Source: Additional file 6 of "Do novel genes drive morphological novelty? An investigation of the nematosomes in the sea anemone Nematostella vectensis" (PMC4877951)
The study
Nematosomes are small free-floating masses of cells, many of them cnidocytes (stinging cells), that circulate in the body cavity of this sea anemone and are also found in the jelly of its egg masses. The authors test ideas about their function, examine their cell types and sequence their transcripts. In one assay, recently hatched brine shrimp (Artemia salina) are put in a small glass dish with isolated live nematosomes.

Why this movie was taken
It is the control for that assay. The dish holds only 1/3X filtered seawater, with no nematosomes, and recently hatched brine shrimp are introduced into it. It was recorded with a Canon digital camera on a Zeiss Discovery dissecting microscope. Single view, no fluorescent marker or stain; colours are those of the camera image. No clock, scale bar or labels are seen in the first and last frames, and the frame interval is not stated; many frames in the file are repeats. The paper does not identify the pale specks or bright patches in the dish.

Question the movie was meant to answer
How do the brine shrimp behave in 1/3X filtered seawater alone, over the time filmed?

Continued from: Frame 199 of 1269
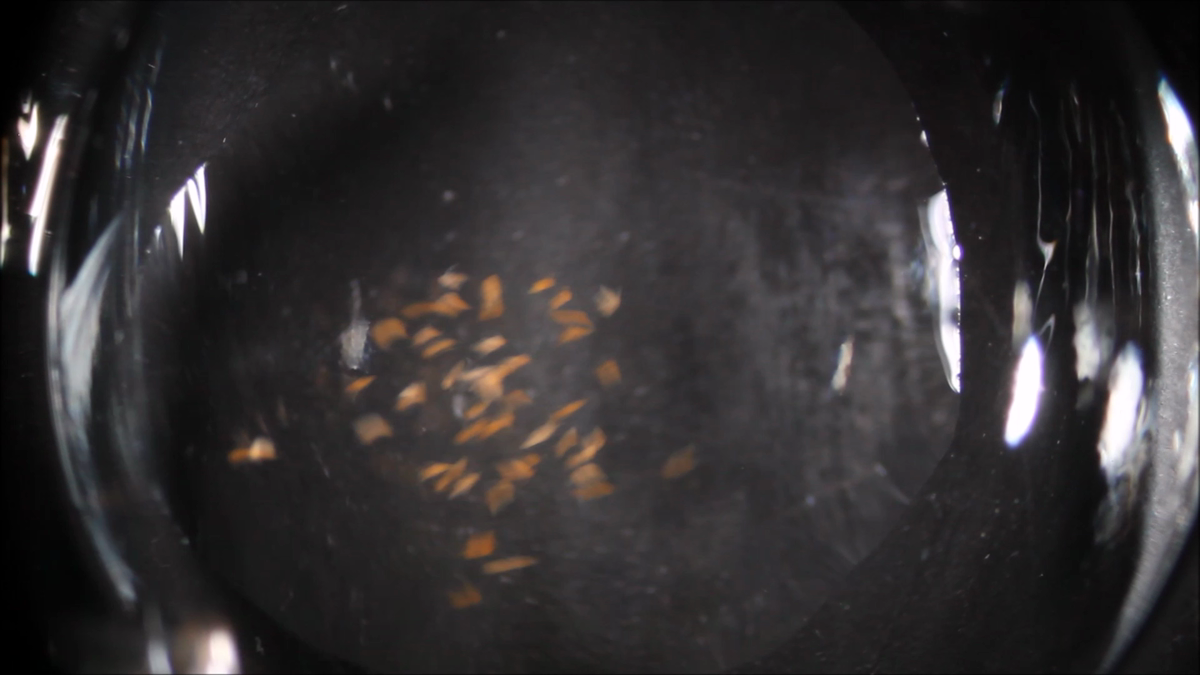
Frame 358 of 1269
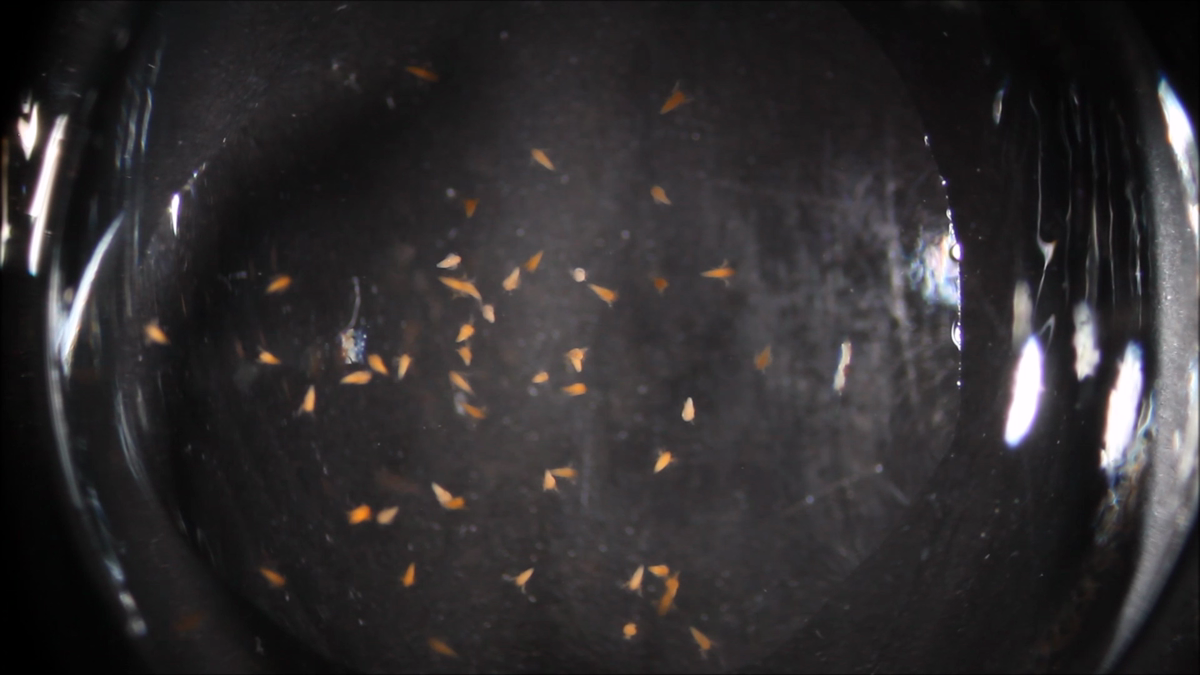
The nauplii are now swimming under their own power in the 1/3X seawater, which settles the doubt left at frame 199. The reflections at the dish edges swing back and forth and largely steady by about frame 250, so the ripples have died away, yet the animals keep moving at about a tenth of a body length per frame. They travel broad end first in about nine of ten measurable steps, as expected if the second antennae near the head row them forward; drifting bodies would show no such preference. The group shows almost no shared direction, so a residual current is not carrying it.

The compact group loosens until its members are scattered across much of the dish. The half nearer the release point held nearly two-thirds of them just after withdrawal and holds about half by frame 358. Fine projections now show at the broad end of many bodies, probably the second antennae, though single beats cannot be followed here. Some animals blur while others nearby are sharp, so they are probably also spreading in depth.

The pale specks stay put, supporting their being inert, although some may simply be stuck to the glass. The shrimp do not gather at one side, so no strong response to light is evident, and no widespread loss of movement appears without nematosomes.

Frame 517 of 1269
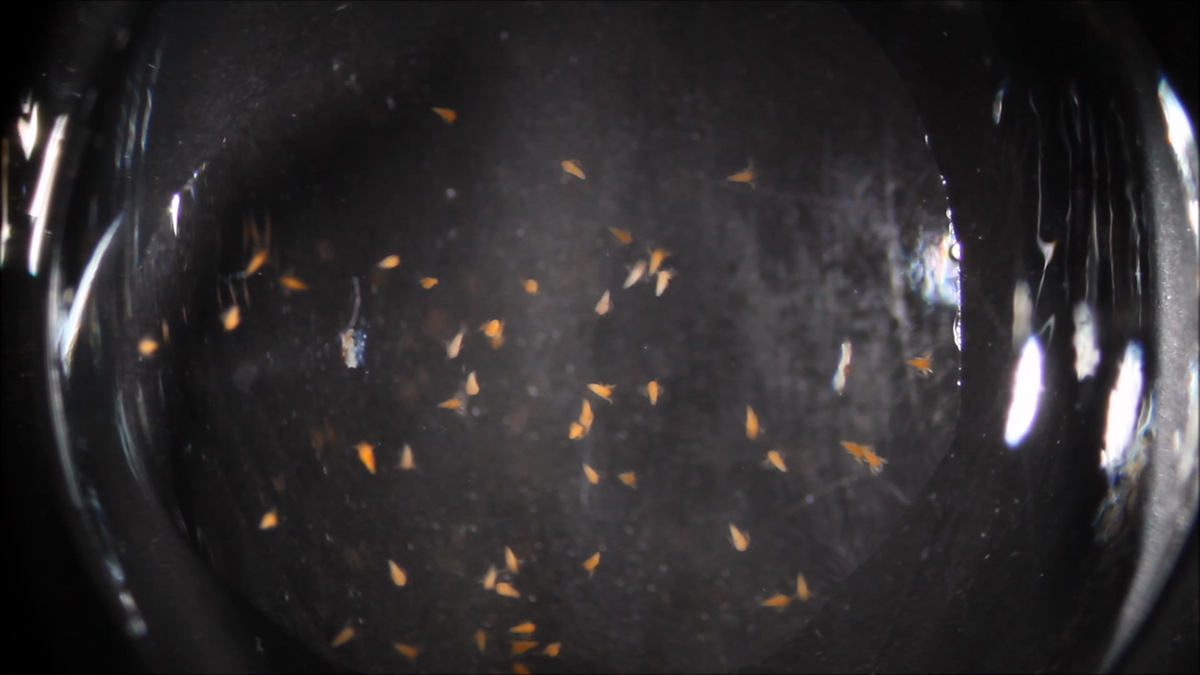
The nauplii keep swimming throughout this interval in the 1/3X seawater, and their range now reaches the far side of the dish, where one animal is close to the rim by frame 517. From other work, a larva this small coasts very little between antennal strokes, so continued travel in still water implies repeated beating, probably fuelled by yolk. Fine projections remain visible at many broad ends, and bodies change position and heading at every step.

Their encounters are brief. Five or six animals crowd together near the middle at frame 411, but that knot has broken up by frame 437, and other pairs and small groups form and dissolve elsewhere. Some apparent contacts may be animals crossing at different depths. Nauplii also overlap a fixed pale object without any visible lasting attachment, which fits its being inert.

There is still no steady drift to one side, and I see no growing set of stationary bodies. Dilution and handling alone have therefore not visibly stopped swimming so far.

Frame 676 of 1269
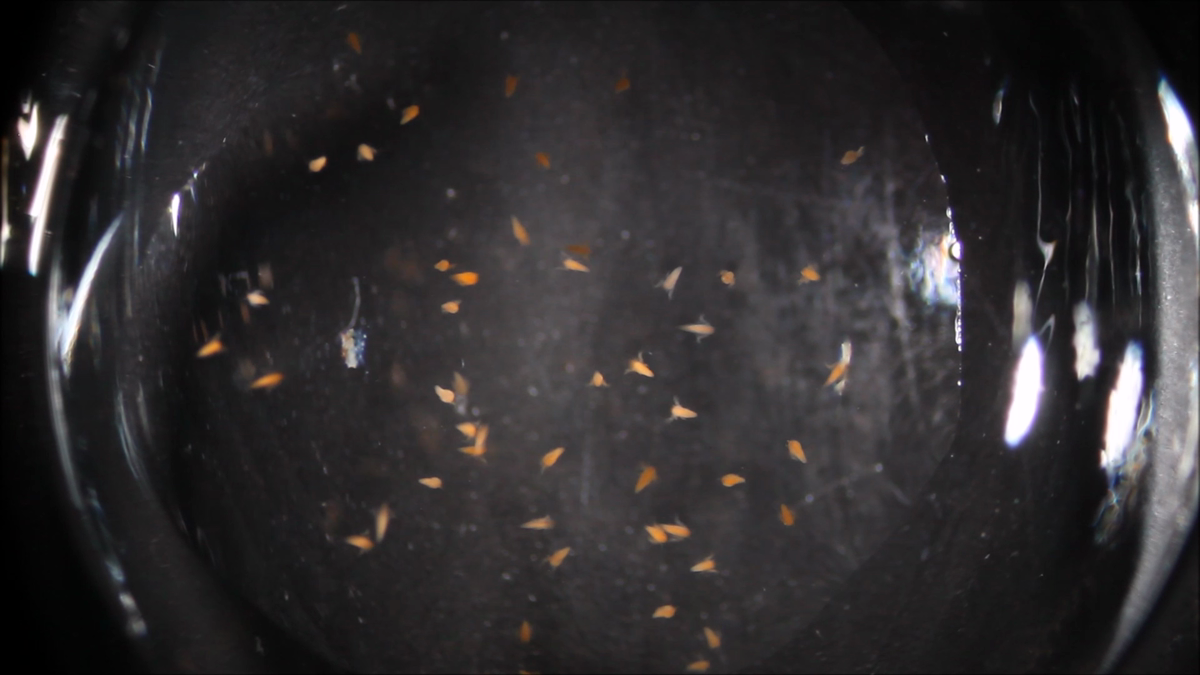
The nauplii keep swimming and mixing in the 1/3X seawater, with no sign of slowing at this sampling. About forty remain in view, and each step rearranges them. The knot near the dish's near edge at frame 517 has thinned by frame 676, while more animals have reached the opposite edge, but they come and go there, so wandering explains this better than directed migration.

They probably use depth too: some bodies look short and round with a fine projection on either side, as expected of a nauplius seen nearly end-on with its second antennae spread, heading up or down.

Several crowd around a fixed pale object at frames 597 and 623, yet it is clear again by frame 676. A second, fainter fixed object, covered by animals earlier, is exposed by frame 570. Touching or passing over these objects therefore causes no visible lasting capture. That is useful for the control, since animals held at nematosomes in the companion assay would differ from such brief encounters.

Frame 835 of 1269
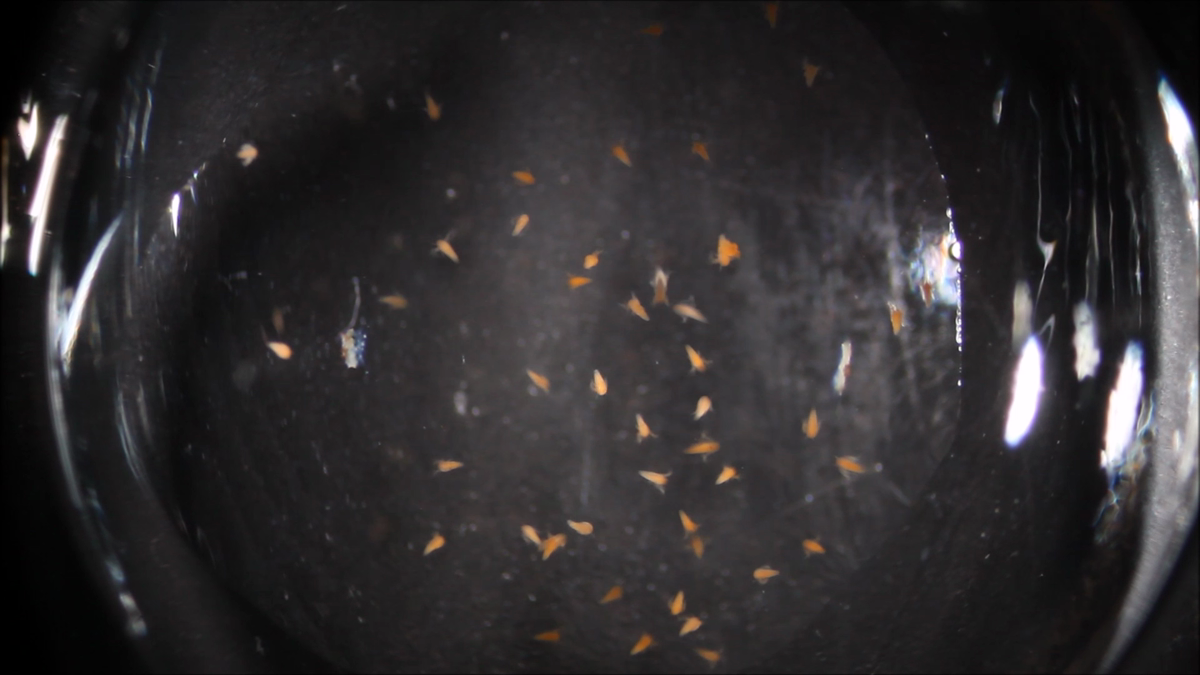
The nauplii go on swimming in the 1/3X seawater, but their distribution now changes: they leave the half of the dish nearer the release point. That half holds about 20 of 44 animals at frame 676 and only about 9 of 44 by frame 835. Animals still cross in both directions, and there is no shared rotation or strong common heading, so a small bias in where they turn probably does this rather than a current sweeping them. Attraction to light is one explanation; newly hatched nauplii of a related species do move toward a light, though briefly, and otherwise keep to walls (PMC9501151). The light direction here is unknown.

Activity shows no decline: pace stays near a tenth of a body length per frame, and nearly all measurable steps are broad end first. The second antennae are probably beating out of step between animals, since projections stand out sideways on some bodies and less on others in the same frame, although viewing angle could also cause this.

Walls do not hold them. One nauplius reaches the rim beside the emptying flank at about frame 754, then turns and follows the wall through frame 781. The animal overlapping one pale object at frame 676 is away by frame 703, again without lasting capture. Some close pairs may include reflections in the glass, so encounters are easily overcounted.

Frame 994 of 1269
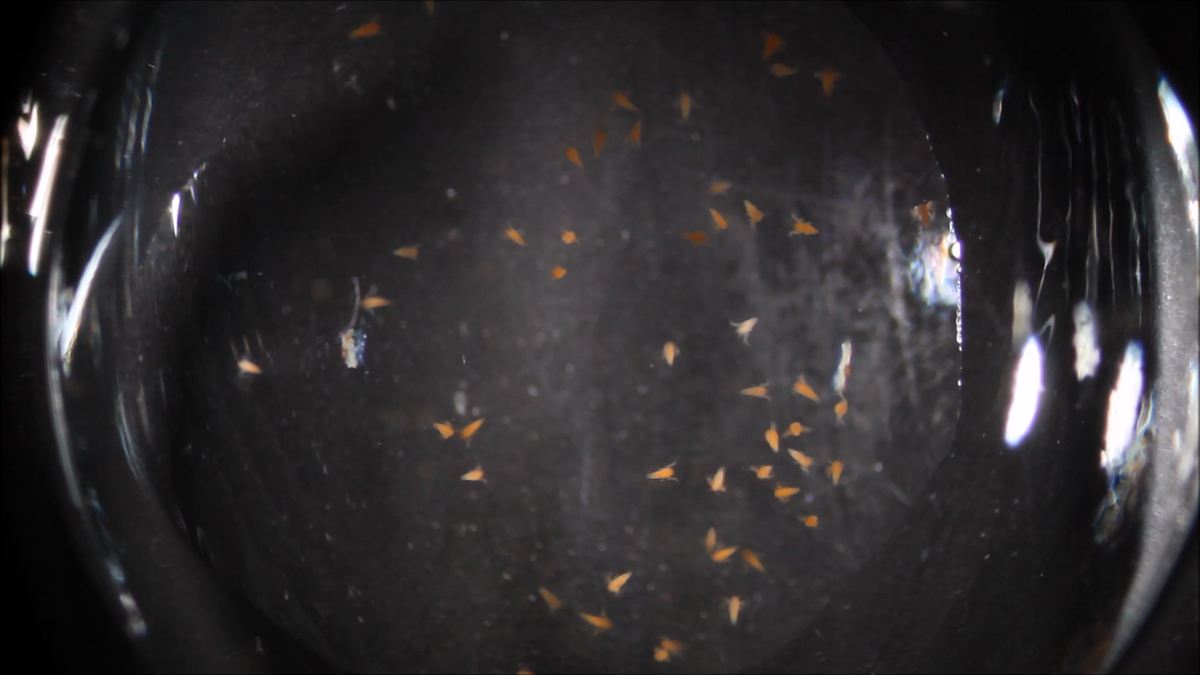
The nauplii still swim actively in the 1/3X seawater, and the lopsided distribution holds: the half nearer the release point still has only about 9 of 44. Not all cover ground equally. One unusually pale animal stays within a small area near the middle until about frame 941, then edges toward the bright rim by frame 994. It is not slow. From frame 841 to 941 it swims a path of about eleven body lengths at the same pace as its neighbours, yet ends within two body lengths of its start, so it is looping. At frames 970 and 988 it looks round with a projection on either side, as expected when seen nearly end-on, so it probably also swims up or down. It is paler than neighbours in the same light, which may mean less pigmented yolk. I matched it by position and tone.

Another animal appears to leave the opposite rim and work along that flank over the whole interval, so walls may guide swimmers for a while.

About a dozen nauplii form a loose group near one fixed pale object by frame 994. At the other object, an animal overlaps it at frame 888, one is still beside it at frame 916, and one overlaps it again at frame 940 before moving off. Visits there can be long, but the visitors keep turning and shifting, so they are not held.

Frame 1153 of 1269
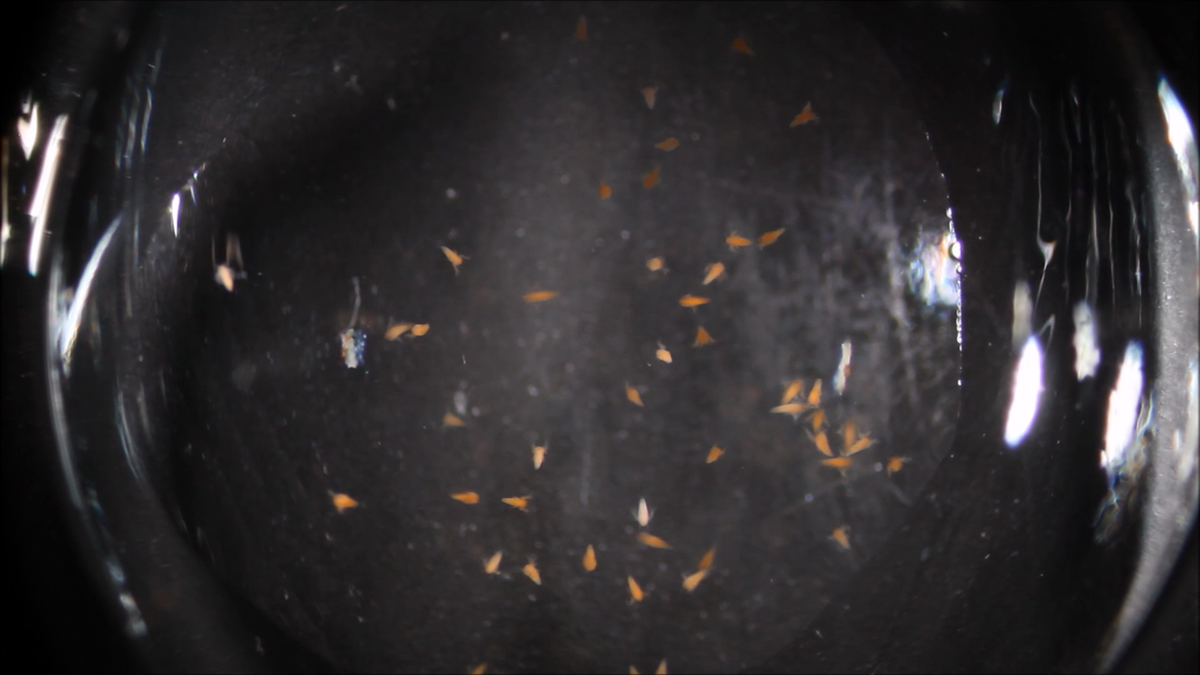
The nauplii keep swimming in the 1/3X seawater, and the animal that had been looping now covers ground. The unusually pale nauplius, if matched correctly by tone, keeps turning near one place until frame 1073, swimming about ten body lengths for a net shift of about two. It then travels toward the dish's near edge through frame 1153, gaining about seven body lengths along a nearly straight path. Its pace does not rise, so it changes how often it turns rather than how hard it swims. It ends broad end leading, with fine projections there, as expected if its second antennae pull it along. Pale pigment therefore need not mean poor condition.

The group near one fixed pale object loosens by frame 1047, and a tighter knot of about ten lies beside the object by frame 1153. Chance meetings, uneven light or local water movement could gather them there, but nothing shows that they are held.

Another animal probably lingers near the sparse flank, changing heading before moving along it. That half of the dish still has only about a quarter of the animals. Overall activity shows no visible decline without nematosomes.

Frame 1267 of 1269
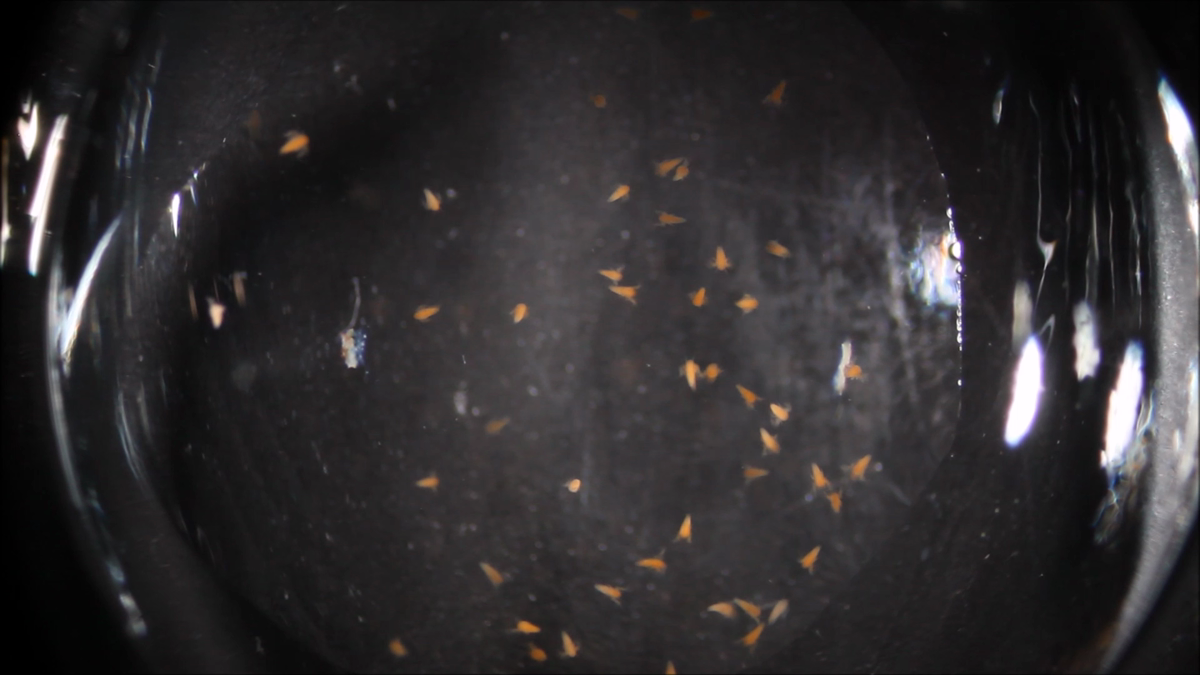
The nauplii are still swimming freely as the recording closes, so 1/3X seawater, handling and the dish did not visibly stop them over the time filmed. The knot of about ten beside one fixed pale object breaks apart by frame 1191, which confirms that its members were not held. One animal overlaps that object at the end, too late to see it leave, while a nauplius at the other object moves clear by frame 1229.

The best-tracked swimmer traces a smooth arc along the sparse flank through every step, probably steered by the wall as its antennae keep beating. Another, near the middle, probably shifts little from frame 1210 but changes from elongated to round, as expected if it tilts up or down.

For the control, sustained loss of movement or attachment with nematosomes would need another cause. Without a known frame interval, swimming speed and longer-term survival remain unmeasured.

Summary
Newly hatched *Artemia* nauplii live on yolk and, from other work, row with their second antennae. The dish holds no identifiable nauplii at frame 1. A pipette arrives by frame 70, animals first appear outside it at about frame 118, and about forty are released by frame 187. Expulsion drives much of this early movement. Withdrawal then shifts the crowd toward the tip (frame 190), pushes it outward (frame 193) and jolts it (frame 196), while ripples distort even a fixed pale object, so motion at frames 187 to 199 cannot be credited to swimming.

Reflections steady by about frame 250, yet the nauplii keep moving without shared direction or rotation. They travel broad end first in about nine of ten measurable steps or more, as expected of animals pulled by antennae near the head. Typical net pace stays near a tenth of a body length per frame from about frame 300 to the end. From about frame 650 to 835 they also leave the half of the dish nearer the release point, and few return.

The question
In 1/3X filtered seawater alone, the nauplii disperse and keep swimming, with no decline in pace, no tracked animal seen to stay still over sixty frames once the water settled, and no lasting capture. The movie answers this clearly for general activity. In the companion movie with nematosomes, the same tracking shows pace falling and most animals nearly stationary by its later part, so the measure can detect a loss of movement.

It answers only partly in finer detail. The frame interval is unknown, so speed in real units and stroke rate are unmeasured. Tracks break when animals cross, so a few weak animals could be missed. This one dish shows that dilution and handling need not stop swimming; by itself it does not show what nematosomes do.

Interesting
Occupancy shifts away from the release side. That half holds about 23 of 44 animals at frames 358 and 517, 20 at frame 676, 9 at frame 835, and 9 to 10 of just over 40 afterwards. The shift is well supported; its cause is not. Attraction to light, wall following or chance turning could explain it, and newly hatched nauplii of a related species show both of the first two (PMC9501151). Rotate the light and repeat in darkness.

One unusually pale nauplius loops near one place through frame 941, then travels from about frame 1073 to 1153. It swims about as fast as its neighbours while looping, so it changes how much it turns rather than slowing. Confidence is moderate, because identity was matched by position and tone. Track individuals from two views and measure pigment.

Nauplii gather at fixed pale objects, then leave. About ten crowd near one at frame 1153 and disperse by frame 1191; at the other, an animal seems to stay from about frame 1170 to 1216 before leaving. Dispersal is fairly certain; attraction is not, since contact and depth are unresolved. Compare visits with those to random places, and add inert beads to test whether lasting attachment needs nematosomes.

